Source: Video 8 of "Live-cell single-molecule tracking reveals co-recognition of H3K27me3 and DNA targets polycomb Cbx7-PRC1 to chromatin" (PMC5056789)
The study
The authors use live-cell single-molecule tracking in mouse embryonic stem cells to measure how Polycomb Cbx proteins (Cbx2, 4, 6, 7 and 8) move in the nucleus and bind chromatin, and to test what targets them there.

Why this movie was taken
It is a control. Other movies follow HaloTag-Cbx7 in wild-type cells, where the untagged endogenous protein is also present and might compete with it. Here HaloTag-Cbx7 is stably integrated in Cbx7 knockout (Cbx7-/-) mouse embryonic stem cells. The fusion is labelled sparsely with the dye Janelia Fluor 549 (shown in green); individual spots are meant to be single labelled molecules. Imaging uses inclined (HILO) illumination in one plane, so molecules can move in and out of focus. It belongs to the 'fractional studies' series, with 30 ms exposures and no gap between frames; the printed clock runs from 0 to 14970 ms over 500 frames. Single panel, no nuclear marker. Scale bar 2 µm.

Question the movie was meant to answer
How do individual HaloTag-Cbx7 molecules move, and what share is stationary or mobile, when endogenous Cbx7 is absent?

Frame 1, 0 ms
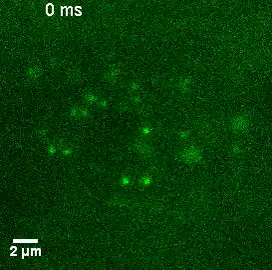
Cbx7 is the main canonical PRC1 Cbx subunit in mouse embryonic stem cells. From other work, its chromodomain binds H3K27me3, the mark laid down by PRC2, and also contacts nucleic acid, while its C-terminal box joins Ring1b and the rest of PRC1, which helps keep developmental genes silent. Each molecule is thought to alternate between diffusing through the nucleoplasm and holding onto chromatin. Here HaloTag-Cbx7 is the only Cbx7 in the cell, so the untagged protein cannot compete for its sites or PRC1 partners, although other Cbx proteins still could.

At 0 ms, a sparse set of labelled Cbx7 molecules lies in or near the focal plane. Three are compact and bright, one alone and two about 1.7 µm apart, as expected for molecules that barely moved during the 30 ms exposure; these are probably chromatin-bound. Fainter spots and hazy patches 1–2 µm across are probably molecules out of focus or diffusing, since a protein moving at a few µm²/s would smear over roughly half a micrometre per exposure. The signals span about 17 µm, wide for one stem cell nucleus, so more than one may contribute. One frame cannot separate bound from mobile; persistence in place over the next frames will.

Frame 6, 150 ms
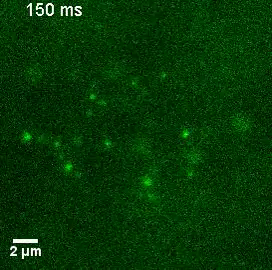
Cbx7 is split between molecules that hold their place and molecules that move within tens of milliseconds, so the knockout nucleus still has sites that retain it without the endogenous protein. One of the two neighbouring bright molecules stays put in all six exposures, as expected if chromatin holds it. Its partner blurs and shifts about 0.8 µm in the first 30 ms, then becomes hard to follow, which suggests diffusion. The lone bright molecule fades near its original position; it may have left focus, blinked or bleached, so this need not be unbinding.

Other Cbx7 molecules come into view: one sharpens by 90 ms and remains nearly in place through 150 ms, perhaps a capture onto chromatin, while another is sharp for only one exposure.

The earlier reading needs correcting: several faint spots also persist in place, so they are more likely slow or bound molecules than fast diffusers. The broad hazes stay put too, but nothing yet shows whether they are out-of-focus Cbx7 or background. Holding still for 150 ms shows confinement, but not whether H3K27me3 or PRC1 partners cause it.

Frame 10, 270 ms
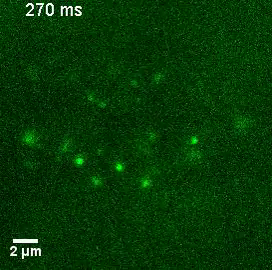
Cbx7 now shows more than a simple bound-or-free split, because some molecules appear to wander slowly. One bright molecule stays within about 0.2 µm for all five exposures, and a pair of fainter ones also hold their places, as expected for chromatin binding lasting at least 120 ms without endogenous Cbx7. At 210 ms a second signal sits about half a micrometre from the bright one, then is gone by 240 ms, probably a passing molecule rather than joint binding.

Another molecule, if it is the same one throughout, dims and then re-sharpens about 0.9 µm away over 120 ms. That is too far for typical chromatin jiggle but slow for a freely diffusing protein, so it may be making brief contacts with chromatin or moving within a larger PRC1 complex. A newcomer at 210 ms lingers within about 0.4 µm, blurring then sharpening, perhaps an early capture. Elsewhere, bright spots change place almost every exposure, which suggests fast diffusers, but crowding makes their identities uncertain.

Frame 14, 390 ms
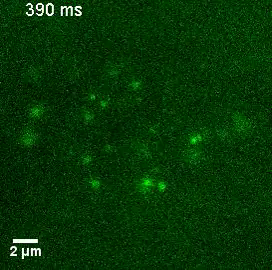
Cbx7 molecules keep exchanging between short holds and movement, while a stable subset stays engaged. Two bright molecules and the faint pair hold position for the full 120 ms, which supports chromatin-bound Cbx7 in the knockout. The right-hand one of the two is the molecule that wandered about 0.9 µm up to 270 ms, if it is one molecule, so its present stillness looks like a capture. The broad hazes also stay put, but that alone does not show that they are bound Cbx7.

Other holds are brief. One bright molecule stays fixed through 330 ms, leaves at most a faint signal about half a micrometre away at 360 ms, and is gone by 390 ms. Another appears to sharpen from a blur, holds from 330 to 360 ms, then disappears. Both may have unbound, perhaps after a transient contact, but bleaching or leaving focus would look the same.

A newcomer at 330 ms, if followed correctly, moves about 1 µm and then 0.4 µm, ending compact 1.3 µm from a bound molecule, so it may be slowing. Below the pair, signal flickers within about 0.8 µm, consistent with one confined molecule or two neighbours.

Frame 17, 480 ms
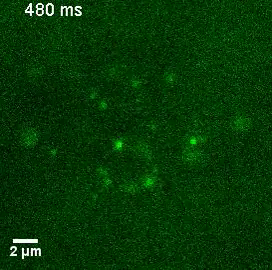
Cbx7 divides further into a held set and a moving set. Two bright molecules and the faint pair keep their places for another 90 ms, as expected for chromatin-bound Cbx7. The right-hand bright molecule had a companion about half a micrometre away; it stays through 450 ms, then fades, so unbinding, bleaching or leaving focus are all possible.

The suspected slowing needs correcting: the compact molecule 1.2 µm from the lower bound one appears to jump about 1.2 µm by 420 ms, lingers within about 0.3 µm to 450 ms, then disappears, so its pause was no lasting capture. Another molecule beside that bound one apparently drifts from about 0.7 to 1.4 µm away while blurring, more like slow diffusion than stable binding.

A bright newcomer at 450 ms is sharp but shifts about 0.5 µm by 480 ms, so sharpness alone does not prove binding. It may be slowly diffusing, or making contacts shorter than one exposure.

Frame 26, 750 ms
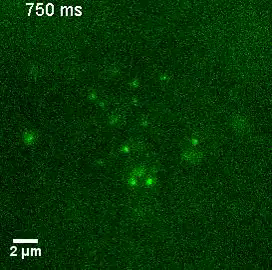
Cbx7 separates further into long holds and intermittent motion. Two bright molecules and the faint pair keep their places for another 270 ms, long enough to make stable chromatin association the likeliest explanation, and without endogenous Cbx7.

The central bright molecule, probably the one that shifted by 480 ms, moves in steps if it is one molecule throughout. It pauses through 540 ms, shifts about 0.6 µm by 570 ms, stays nearly put to 660 ms, then lies about 1 µm away at 720–750 ms. That refines the earlier slow-diffusion reading: brief captures between short excursions fit better, though one molecule replacing another could look the same.

A bright cluster below it spreads over about 1 µm by 570 ms and is only haze by 600 ms, so it was a transient encounter or passing molecules. A sharp newcomer 1.3 µm from the lower bound molecule at 750 ms is too new to call bound.

The leftmost haze tightens in place from 660 ms, supporting a confined molecule moving into focus.

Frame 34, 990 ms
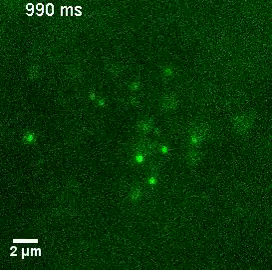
Cbx7 keeps a long-lived bound set while other molecules pass through, pause and leave. The lower bound molecule, the right-hand one and the faint pair hold their places within about 0.2 µm. Signal at the lower molecule's place is now continuous for about 1 s, allowing for a shift of about 0.3 µm, and the right-hand one has been fixed for about 0.7 s, so stable chromatin engagement evidently does not need endogenous Cbx7.

The sharp newcomer beside the lower molecule is gone by 780 ms, so it was at most a brief hold. The central molecule blurs about 0.6 µm away by 780 ms and is lost by 840 ms, as expected if it resumed diffusing.

New holds appear. A molecule that comes into view by 870 ms blurs almost in place by 990 ms, probably moving along the focal axis. Another bright one holds from 960 to 990 ms, and a faint haze near it sharpens, perhaps two early captures. A molecule at the upper right keeps its place through 960 ms, then shifts about 0.5 µm in 30 ms, which suggests release more than bleaching.

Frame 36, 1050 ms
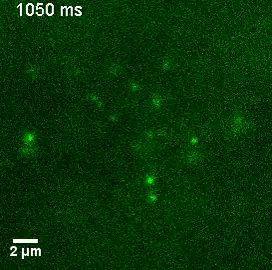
Cbx7 turns over quickly around its stable sites: within 60 ms two bright central molecules disappear while the long-held ones stay. The right-hand molecule keeps its place, the lower one shifts by less than 0.2 µm, and the faint pair persists but dims. Their retention still looks like stable chromatin binding.

The two central losses differ. One molecule stays put at 1020 ms and is gone by 1050 ms, so bleaching, unbinding or leaving focus are all possible. The other apparently jumps about 1 µm first, then leaves only a faint signal at most, which fits diffusion better; if it was captured at all, the hold was brief.

At 1020 ms the lower molecule looks brighter and broader, and by 1050 ms a second spot lies about 1.4 µm away, probably a passing molecule that had overlapped it. The upper-right molecule moves another 0.5 µm while fading, which supports its suspected release. The far-left molecule holds while a blurred companion appears beside it.

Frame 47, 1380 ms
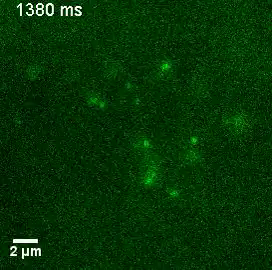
Cbx7 keeps its right-hand bound molecule and the faint pair in place, extending the right-hand hold to roughly 1.1 s without endogenous Cbx7. The pair brightens and dims repeatedly, so its earlier fading was not loss.

Other molecules are less settled. The lower bound molecule holds through 1320 ms with a faint neighbour, but by 1380 ms its signal is stretched and hazy; it may be releasing, or a second molecule may be overlapping it. The far-left molecule is still bright at 1320 ms and gone at the very next exposure, ending a hold of about 0.7 s that had been unbroken since about 630 ms. So abrupt a loss fits unbinding or bleaching better than drift out of focus.

A central newcomer is bright only at 1200 ms, dims about 0.5 µm away by 1260 ms and is lost by 1320 ms, suggesting a brief contact at most. The top molecule holds within about 0.2 µm for 330 ms and then brightens, probably entering focus. If it is the one suspected of release, it was soon recaptured.

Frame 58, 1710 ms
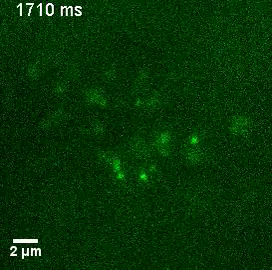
Cbx7 keeps exchanging at short-lived sites while a few molecules stay engaged. The right-hand molecule has not moved, extending its hold to roughly 1.4 s without endogenous Cbx7. The faint pair also stays in place, though its left member blurs, probably from drifting out of focus. A dim spot near the centre holds throughout; it has kept nearly the same place since at least 540 ms, so it is probably another bound molecule.

The suspected release of the lower molecule now looks less likely: signal broadens there through 1590 ms, then is compact again by 1650 ms, about half a micrometre from where it began, with a faint neighbour 1 µm away. Overlapping molecules fit best, though replacement is possible.

A compact newcomer appears by 1590 ms, about 1.8 µm to its left, and wanders within about 0.6 µm for 120 ms, dimming and brightening again, so it is confined rather than clearly captured; a second spot lies about 0.8 µm from it by 1710 ms. The top molecule dims in place from 1440 ms and is gone by 1500 ms, so bleaching, defocus or unbinding could explain it. The bright central molecule is lost within 60 ms.

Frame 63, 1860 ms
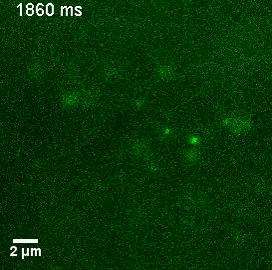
Cbx7 loses molecules from two established places but keeps its most stable one, so retention is long without being permanent. The right-hand molecule does not move, extending its hold to roughly 1.6 s without endogenous Cbx7, and the dim central spot and the lower molecule's faint neighbour also persist.

The lower site stays bright through 1740 ms, about 1.7 s after the movie began. At 1770 ms it has only a weaker spot about 0.4 µm away, while a bright one lies 1 µm to the left, stays there at 1800 ms and is gone by 1860 ms. Release followed by a brief recapture is plausible, but other molecules are close enough to be mistaken for it. The compact molecule to its left lasts to 1770 ms, about 180 ms in all, then is lost.

The two members of the faint pair end differently. The left one has dimmed gradually since about 1500 ms, as if leaving focus, whereas the right one is still clear at 1830 ms and drops to background by 1860 ms, as bleaching or unbinding would produce. An upper molecule drifts about 0.8 µm in 60 ms while blurring, as expected for slow diffusion, whereas a central newcomer sharpens nearly in place, perhaps an early capture.

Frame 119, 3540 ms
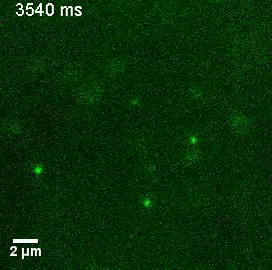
Cbx7 now falls into a small, very persistent set and a pool that mostly turns over within a few hundred milliseconds. The right-hand molecule is visible in every exposure, extending its hold to about 3.3 s without endogenous Cbx7. Unseen replacement would have to happen within 30 ms at one spot, so a single stable chromatin engagement is the simpler reading; its dip in brightness near 2.5 s and recovery suggest movement along the focal axis. The dim central spot and a fainter one about 5 µm below it also persist.

Around them, most positions are not reused. Two molecules at the lower left at 2130 ms are no longer there at 2430 ms, and a bright one at 2610 ms drifts and is lost by 2970 ms. An intermediate case, a weaker molecule near the right-hand one, stays within about 0.3 µm from 2370 to 2790 ms, a hold of roughly 0.4 s.

Two bright molecules near the end are slow but not fixed. A bottom one, sharp by 3090 ms, smears into a streak about 3 µm long at 3270 ms, then sharpens again and roams within about 1.6 µm to 3540 ms. The streak could be that molecule diffusing or several in a row. Another enters at the far left from 3300 ms, moves about 1.5 µm, and then stays within roughly half a micrometre from 3420 ms, perhaps an early capture.

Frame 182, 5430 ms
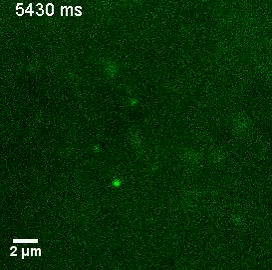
Cbx7 has lost its longest-held bright molecule while dimmer ones stay engaged. The right-hand molecule is bright in place in every exposure to 4320 ms, falls to about a third at 4350 ms and is gone by 4380 ms, never to reappear in this stretch. That ends a hold of about 4.1 s. Loss from full brightness in a single step is what one labelled molecule gives, whether its dye bleached or it unbound within an exposure; either way 4.1 s is a lower limit on binding only if the dye failed first. The dim central spot and another about 5 µm below it persist, although the lower one fades from about 4.8 s; long retention without endogenous Cbx7 is therefore not unique to one site.

The two bright roaming molecules were not lasting captures. The far-left one keeps near its place to about 3660 ms, moves more than 1 µm, and is gone by 3810 ms. The bottom one wanders about 2 µm and is lost by 4020 ms, so a molecule can stay sharp for close to a second while moving slowly, perhaps through repeated short contacts. A bright newcomer, clear from 5100 ms, roams within about 1 µm to 5430 ms, confined rather than firmly bound. The generally sparser signals probably reflect bleaching as well as exchange.

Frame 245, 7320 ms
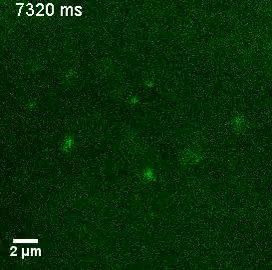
Cbx7 keeps a few sites occupied for seconds and gains a new one. The dim central molecule stays within about 0.2 µm throughout; it has been visible in nearly every exposure since 540 ms, so its hold now reaches about 6.8 s, the strongest case so far for stable chromatin binding without endogenous Cbx7. The faint spot about 5 µm below it is last seen at about 5910 ms.

A fainter molecule at the left appears at 5460 ms and stays within about 0.3 µm, an apparent capture lasting at least 1.9 s. Near 6510 ms a second molecule approaches it, overlaps it from 6630 ms and makes the site several times brighter. From about 7050 ms the two separate, and by 7320 ms they lie about half a micrometre apart, so the stretched shape is two neighbouring molecules. Their overlap shows closeness only, since two molecules less than about 0.3 µm apart look the same as two in one complex.

The bright roaming newcomer moves on and is lost by 5670 ms. At the lower right, a weaker signal drifts about 2 µm from 6180 to 6900 ms in successive small steps, which fits one slowly moving molecule better than a series of visitors.

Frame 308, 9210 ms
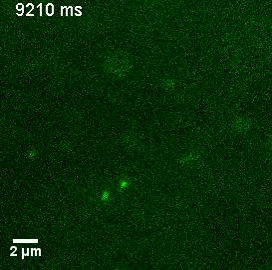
Cbx7 loses one very long hold and gains another, so chromatin sites still capture and keep molecules nine seconds in, without endogenous Cbx7. The dim central molecule vanishes between 7590 and 7620 ms and does not come back in this stretch, ending an apparent hold of about 7 s. A loss in one exposure fits bleaching or unbinding, not slow drift out of focus.

A lower molecule gives the clearest arrival: it moves about 1 µm over 7980–8040 ms, then stays within about 0.4 µm to 9210 ms, a hold of about 1.2 s so far. It dims and blurs from 8580 to about 8910 ms before sharpening again in place, as expected for bound Cbx7 moving through focus. A second bright molecule 1.8 µm away at 9210 ms is too new to call bound.

The two left-hand molecules keep separating, by 0.6 to 1.3 µm, until the upper one is lost soon after 8600 ms, so it was a slow visitor. The lower one stays put and dims, yet remains faintly detectable in the same place to 9210 ms, about 3.7 s after it appeared. Another farther left holds from about 7230 to 8250 ms, then shifts back and forth by about 1 µm and is gone by 8850 ms, perhaps release and brief recapture. The hazes to the right persist.

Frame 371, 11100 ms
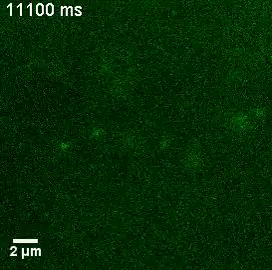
Cbx7 keeps one left-hand hold while losing its brightest molecule. Of the two bright neighbours, the upper one is the molecule captured at about 8 s; it stays in place to 9630 ms, a hold of about 1.6 s, and is gone by 9690 ms through unbinding, bleaching or both. Its neighbour is lost much sooner, so it was a brief visitor.

The fainter molecule at the left stays within about 0.3 µm and brightens again from about 10.5 s. It lies where the dimmed left-hand molecule was, and weak signal bridges the dim period, so this is most simply the same molecule returning to focus. Its apparent hold since 5460 ms is then about 5.6 s, although replacement during the dim period cannot be excluded. Other molecules pass within about 1.2 µm of it and are gone in a few exposures.

The place of the long-held central molecule remains empty; the broad central haze, about 3 µm away, is a separate, steady signal. The right-hand hazes also persist. Several labelled molecules out of focus or autofluorescence could explain such durability, so the hazes are not evidence of single-molecule binding.

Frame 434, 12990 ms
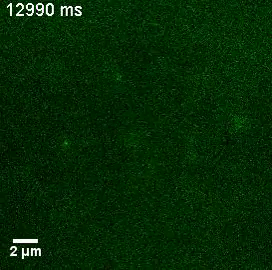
Cbx7 now shows its clearest long hold while the molecules around it come and go. The left-hand molecule is visible in nearly every exposure and wanders only about 0.4 µm, as chromatin-bound molecules do when the fibre itself moves. If it is the one that appeared at 5460 ms, its hold now reaches roughly 7.5 s, which makes stable chromatin engagement without endogenous Cbx7 the likeliest explanation.

Its brighter neighbour behaves differently: signal lies about 0.6 to 0.9 µm away by 11400 ms and is lost by 11730 ms, consistent with slow diffusion or a new visitor. A central molecule visible near 12360 ms changes place by more than 0.7 µm within 90 ms on either side, so it was passing through. A bright newcomer below the left-hand molecule is sharp at 12720 ms, then blurs and shifts within about 0.6 µm until 12900 ms, at most a hold of about 0.2 s.

An upper haze at 12060 ms gives way to a tighter, faint signal that stays within about 0.4 µm from 12270 to 12990 ms, probably a bound molecule moving through focus or a capture. The right-hand hazes persist, though the lower one is faint by the end. Fewer visible molecules probably reflects bleaching.

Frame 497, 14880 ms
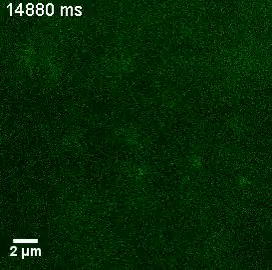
Cbx7 at the left-hand site fades out slowly, while a brighter newcomer keeps moving. The left-hand molecule stays within about 0.3 µm but dims steadily from about 13.2 s, and single exposures no longer show it clearly after about 14.1 s. That gives an apparent hold of about 8.6 s since 5460 ms. The fading is gradual, and very weak signal remains there when exposures are averaged, so drift out of focus fits better than unbinding or one-step bleaching, and the end of binding was probably not seen. The upper molecule also keeps its place to about 14160 ms, roughly 1.9 s in all, which supports binding over a passing visit.

A brighter signal behaves differently. It is lost after 13320 ms; one appears nearly 2 µm away from 13500 ms and roams within about 2 µm to 13980 ms, rarely staying put for more than two exposures. That fits slow diffusion with at most brief contacts, not a fixed hold.

A sharper signal appears about half a micrometre from the centre of the right-hand haze between 14100 and 14520 ms, then fades; it may be a molecule lying over the haze rather than the haze itself tightening. The compact lower-centre spot at 14880 ms is too new to call bound.

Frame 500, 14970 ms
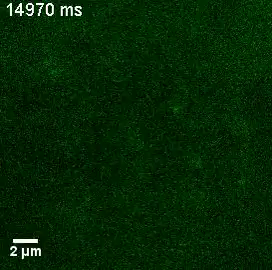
Cbx7 ends the movie as it began, with confined molecules alongside brief visitors. The compact lower-centre signal flickers: it is lost at 14910 ms, is back within about 0.1 µm at 14940 ms, then is missing again at 14970 ms. Dye blinking or a small movement along the focal axis by one bound molecule would explain this, as would two molecules visiting the same place. It also means that one missed exposure is not evidence of release.

The right-hand haze dims in place, and the lower-right signal stays within about 0.2 µm while fading, which supports confinement. A molecule near the haze appears only at 14910 ms, so any contact was brief. The compact upper-central newcomer at 14970 ms lies nearly 6 µm from the flickering spot, too far for the same molecule in 30 ms.

Overall, Cbx7 shows both mobile and seconds-long retained behaviour without the endogenous protein. The fractions, and any effect of competition, need quantitative tracking and comparison with wild-type cells.

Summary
Cbx7 is thought to search the nucleoplasm and intermittently hold chromatin, through H3K27me3, nucleic acid or PRC1 partners. In these knockout cells, HaloTag-Cbx7 shows motion consistent with such exchange. In the first 150 ms, one bright molecule stays put while its neighbour blurs and shifts about 0.8 µm. From 480 to 750 ms, another appears to move in steps of 0.6–1 µm between pauses. One molecule wanders into place by 270 ms, is present in every exposure to 4320 ms, and is gone within 60 ms, a hold of about 4.1 s. A dimmer central one holds from about 540 to 7590 ms, about 7 s, and also ends abruptly. A left-hand one appears at 5460 ms and keeps its place until it fades near 14.1 s, about 8.6 s if no replacement occurred while it was dim. New captures therefore still arise late, one of them visibly at about 8 s. Many other molecules last under about 0.3 s, and some stay sharp for up to a second while roaming 1–2 µm. Visible signals fall from about 18 to 3 per exposure, probably mainly from bleaching. The movie does not show which interaction retains Cbx7.

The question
The movie answers partly. Without endogenous Cbx7, individual HaloTag-Cbx7 molecules are both mobile and stationary. Consecutive frames at 0–150 ms and 480–750 ms show the contrast best; the unbroken holds of 4.1 and 7 s show that stable retention needs no untagged Cbx7. Some molecules move slowly or within about a micrometre, so two states may be too few. In wild-type stem cells, tracking of HaloTag-Cbx7 gave about 40% chromatin-bound, 40% confined and 20% free [PMC5970213], while endogenously tagged CBX7 gave 18% bound [PMC7873255], so the share depends on method and expression. The share here cannot be read by eye: fast molecules blur and are undercounted, and bleaching, defocus and crowding break tracks. The paper's wild-type Cbx7 movie also contains signals kept in place for seconds, but one cell of each kind cannot test competition. That needs displacement analysis of many cells tracked identically.

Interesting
First, two hazy patches on the right last the whole movie. They lose only about a third to a half of their brightness while most single molecules disappear, and the farther one lies outside the region, about 16 by 12 µm, that brief molecules visit. Background fluorescence outside the nucleus is therefore likelier for that one than a Polycomb-rich domain; the nearer one, inside the region, could be either. The H2A and NLS movies also contain steady blurred patches. Confidence is moderate. Unlabelled cells, z-stacks and Ring1b co-imaging would test this.

Second, brief bright signals concentrate in a lower-central zone about 4 µm wide, with about 27% of them in roughly 10% of the visited area. It may be rich in binding sites, but signals there are also brighter, so better focus or illumination could explain it, and one roaming molecule counts many times. Confidence is low. Maps of accumulated positions, compared with H3K27me3 and with a non-binding HaloTag control, would help; losing PRC2 or mutating the chromodomain would test cause.

Third, apparent pauses between steps of 0.6–1 µm (480–750 ms) suggest brief contacts during target search. Confidence is moderate to low, because different molecules could be linked by mistake. Sparser labelling, faster stroboscopic imaging, and chromodomain or Cbox mutants would test it.

